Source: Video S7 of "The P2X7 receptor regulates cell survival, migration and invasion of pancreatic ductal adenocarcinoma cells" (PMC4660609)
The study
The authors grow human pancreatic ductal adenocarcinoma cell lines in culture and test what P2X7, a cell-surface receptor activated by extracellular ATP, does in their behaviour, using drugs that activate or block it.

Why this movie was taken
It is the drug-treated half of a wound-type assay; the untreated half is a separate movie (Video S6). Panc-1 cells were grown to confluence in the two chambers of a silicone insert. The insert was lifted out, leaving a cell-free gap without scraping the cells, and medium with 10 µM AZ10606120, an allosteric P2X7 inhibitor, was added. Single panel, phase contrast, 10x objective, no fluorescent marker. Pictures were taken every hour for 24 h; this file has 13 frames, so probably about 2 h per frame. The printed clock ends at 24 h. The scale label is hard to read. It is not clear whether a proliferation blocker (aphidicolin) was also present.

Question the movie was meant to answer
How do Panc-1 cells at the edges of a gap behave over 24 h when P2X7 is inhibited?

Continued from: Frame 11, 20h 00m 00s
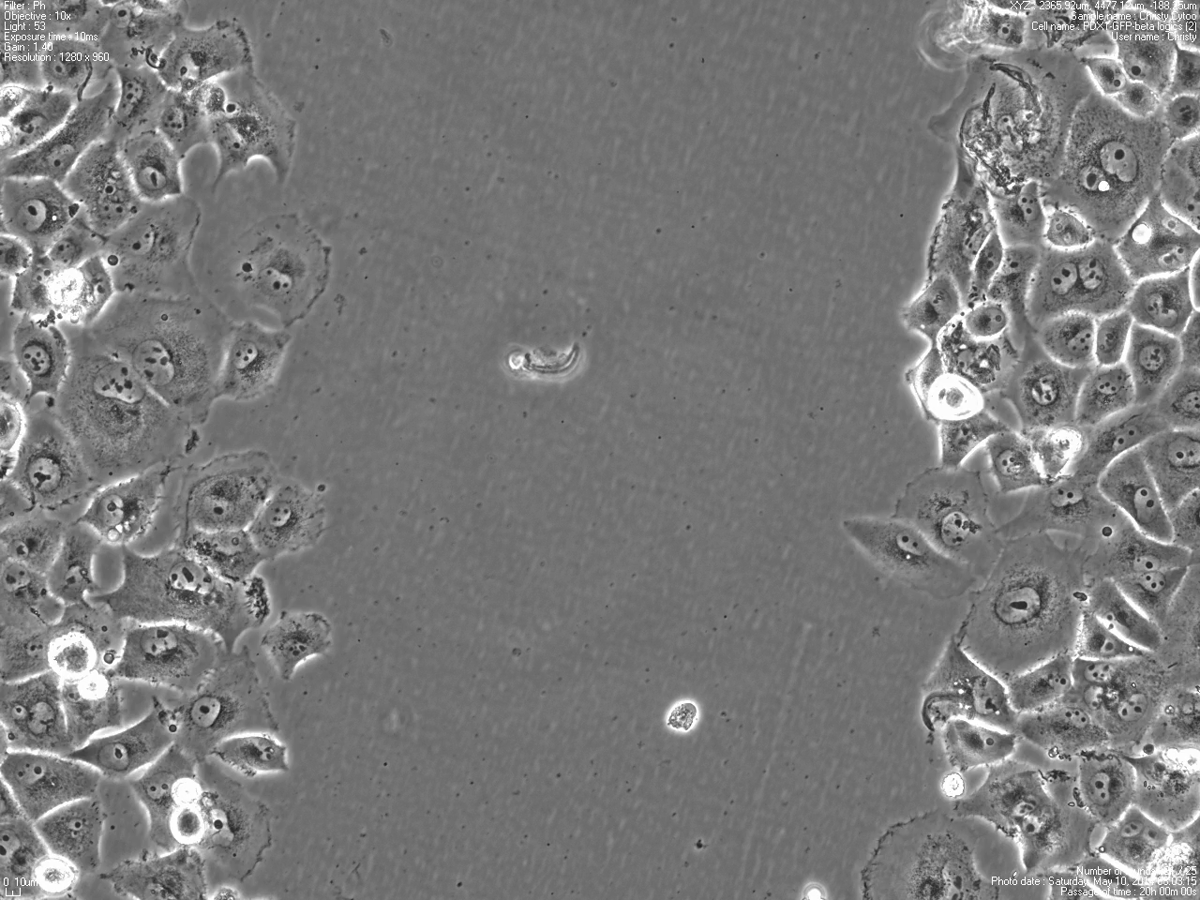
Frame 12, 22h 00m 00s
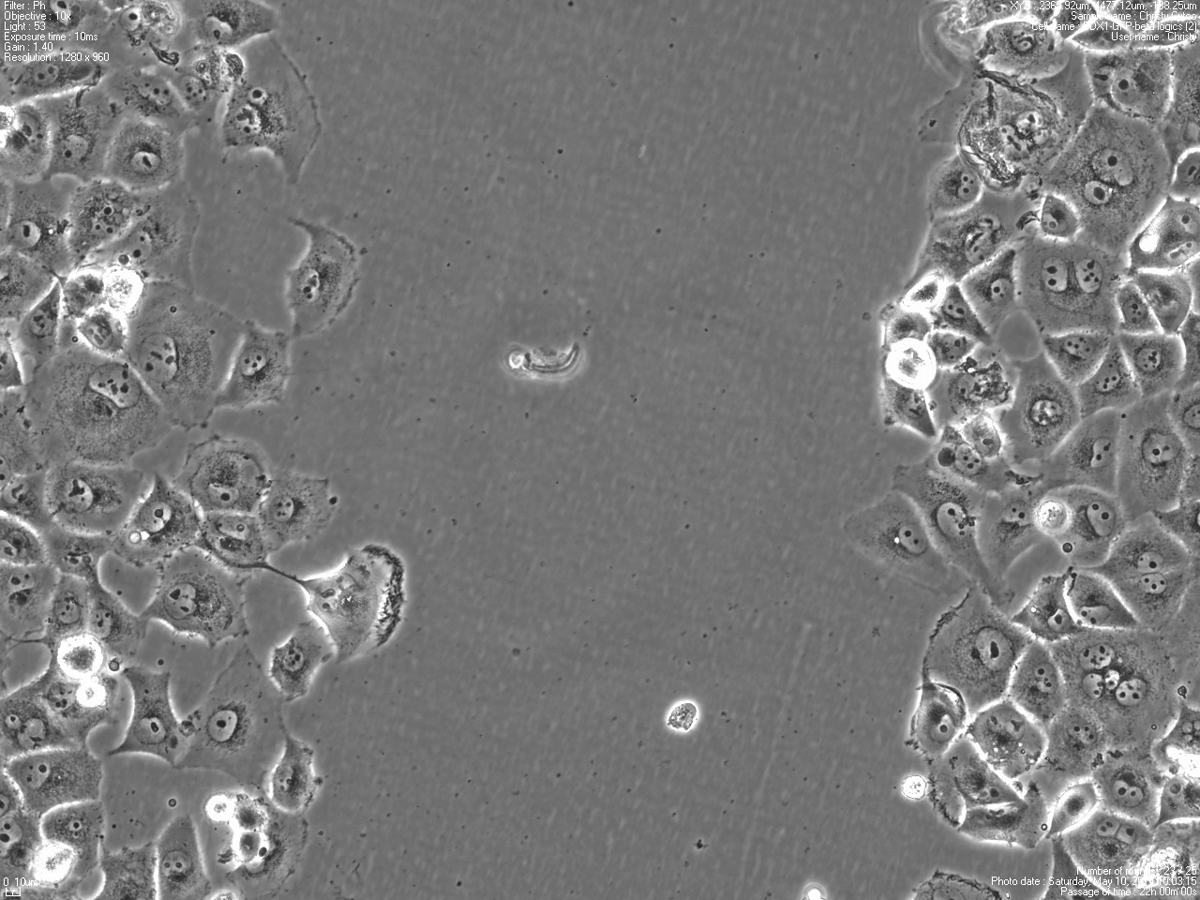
P2X7-inhibited cells can still break out quickly. On the ragged margin, a fan-shaped cell now lies well inside the gap, its dark, ruffled front facing bare substrate. Its arrangement of nucleoli makes it probably the former leader on a second excursion: the small ruffle it carried at 20 h has become a full front, and its nucleus has moved about 100 µm outward in 2 h. Its rear is drawn into a thin strand still reaching the sheet, as expected if front actin assembly outpaces rear release. The formerly disc-shaped cell has also polarised: its outer rim advances while its rear becomes concave, probably through myosin contraction, and it now stands free. Bare patches inside the sheet show that neighbours are not keeping up.

On the moulded margin, the pointed leader broadens into a blunt lamella without gaining ground, and its companion elongates alongside. The large cell becomes more compact and shifts outward, its ruffles now facing the gap, so it has repolarised. Small cells around the bright round cell bulge outward with it. The front remains ragged and the gap wide.

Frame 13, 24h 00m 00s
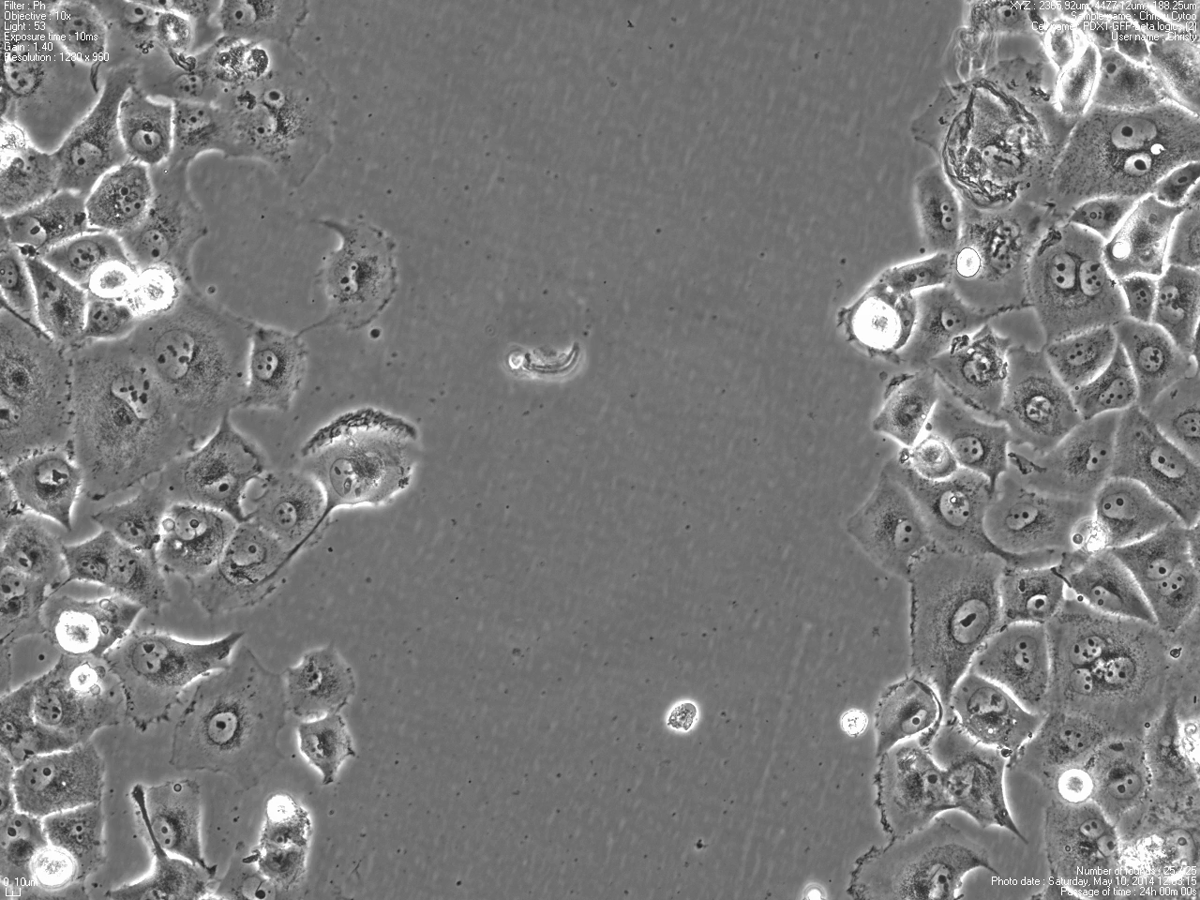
After 24 h of P2X7 inhibition, the cells can still move fast but steer poorly. On the ragged margin, the fan-shaped leader has swung its ruffled front about a quarter turn and travelled nearly 90 µm along the margin, gaining almost no depth. Its long tail still reaches cells near its old anchorage, so front actin assembly was probably redirected while the rear stayed held. The former disc-shaped cell does move outward, trailing a thin strand to a neighbour as the bare patch behind it widens.

On the moulded margin, the small crowded cells loosen and flatten, with new openings between them. The bright round cell moves outward with a spread, spiky-rimmed cell beneath or around it, still undivided, which fits a passenger better than mitosis.

About 60% of the gap is still open, with each front some 110 to 125 µm forward, whereas the untreated gap has almost closed by 24 h. Blocking P2X7 therefore leaves motility intact but goes with much slower closure. The untreated sheet began more crowded and with a narrower gap, so one pair of fields cannot assign all of that difference to the receptor.

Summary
Removing the insert gave border cells a free side. They probably polarised by Rac- and Arp2/3-driven protrusion, new integrin adhesions and myosin contraction, although the movie shows only shape and movement. P2X7 was inhibited from the start, yet broad lamellae opened by 4 h, mainly on the moulded margin. By 8 h whole cells were leaving the ragged margin, although the moulded front had gained more ground.

From 12 to 18 h motility stayed high but lacked steady direction: cells swapped neighbours, lamellae withdrew, and a leader that entered the gap by 16 h had returned by 18 h. From 20 to 24 h cells flattened and a few broke out. The fan-shaped cell at 22 h is probably the same leader on a second excursion; it then turned along the margin while its tail stayed anchored.

Loose junctions probably let cells slide and detach rather than tow a cohesive sheet. Some cells divided and a few seemed to die. The gap narrowed by about 13% at 8 h, 24% at 16 h and 38% at 24 h, or roughly 5 µm per hour for each front.

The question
With P2X7 inhibited, Panc-1 edge cells still spread, polarise, detach and migrate, but advance slowly and unevenly. About 60% of the gap remains open at 24 h (compare 0, 8, 16 and 24 h). Untreated cells (Video S6) had closed about 27% at 8 h and 60 to 65% at 16 h, and nearly everything by 24 h, advancing about twice as fast per front. Slow closure is therefore not simply normal for Panc-1 here, and fits a role for P2X7 in productive advance. Independent work agrees in part: PANC-1 cells expressing the low-function Gly150Arg receptor variant migrate less (PMC11044319).

The pair does not settle the cause. The untreated sheet began visibly more crowded, with a gap of about 480 µm against 610 µm, and each condition is one field. Crowding and proliferation can speed closure, possible aphidicolin treatment is unknown, receptor block is not verified, and the drug may have other targets.

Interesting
First, direction may be lost more than speed. Followed by its nucleoli, the treated leader travelled at least 450 µm from 12 to 24 h yet ended only about 85 µm deeper. One large untreated edge cell kept its lamella toward the gap and moved about 190 µm outward from 6 to 22 h. These are two chosen cells, and the late identity of the treated one is probable, so confidence is low to moderate. Track many edge cells at matched density, with P2X7 knockdown.

Second, leaders keep long tails (14, 16, 22 and 24 h). Ca2+ entry and calpain help breast cancer cells detach (PMC8700618), so less P2X7-driven Ca2+ entry might delay rear release. But two untreated cells are also joined by a long strand at 20 h, so tails alone are not a drug effect. Compare tail lifetimes, imaging Ca2+ and paxillin.

Third, a bright round cell on the moulded margin moves along and outward and at 24 h has a spread cell beneath or around it. It could be a passenger, or a cell being engulfed (entosis or clearance of a dying cell). Confidence is low, because phase contrast cannot separate on from inside. Use membrane-labelled mixed cells, confocal stacks and a death dye.

Fourth, very large cells, several apparently multinucleate, are present from 0 h, so the drug did not create them; the untreated sheet has them too. They may be polyploid cells from failed cytokinesis or fusion, and some lead while others stay put as neighbours slide around them. Confidence is moderate. Label nuclei and membranes, then track lineage and speed against ploidy.

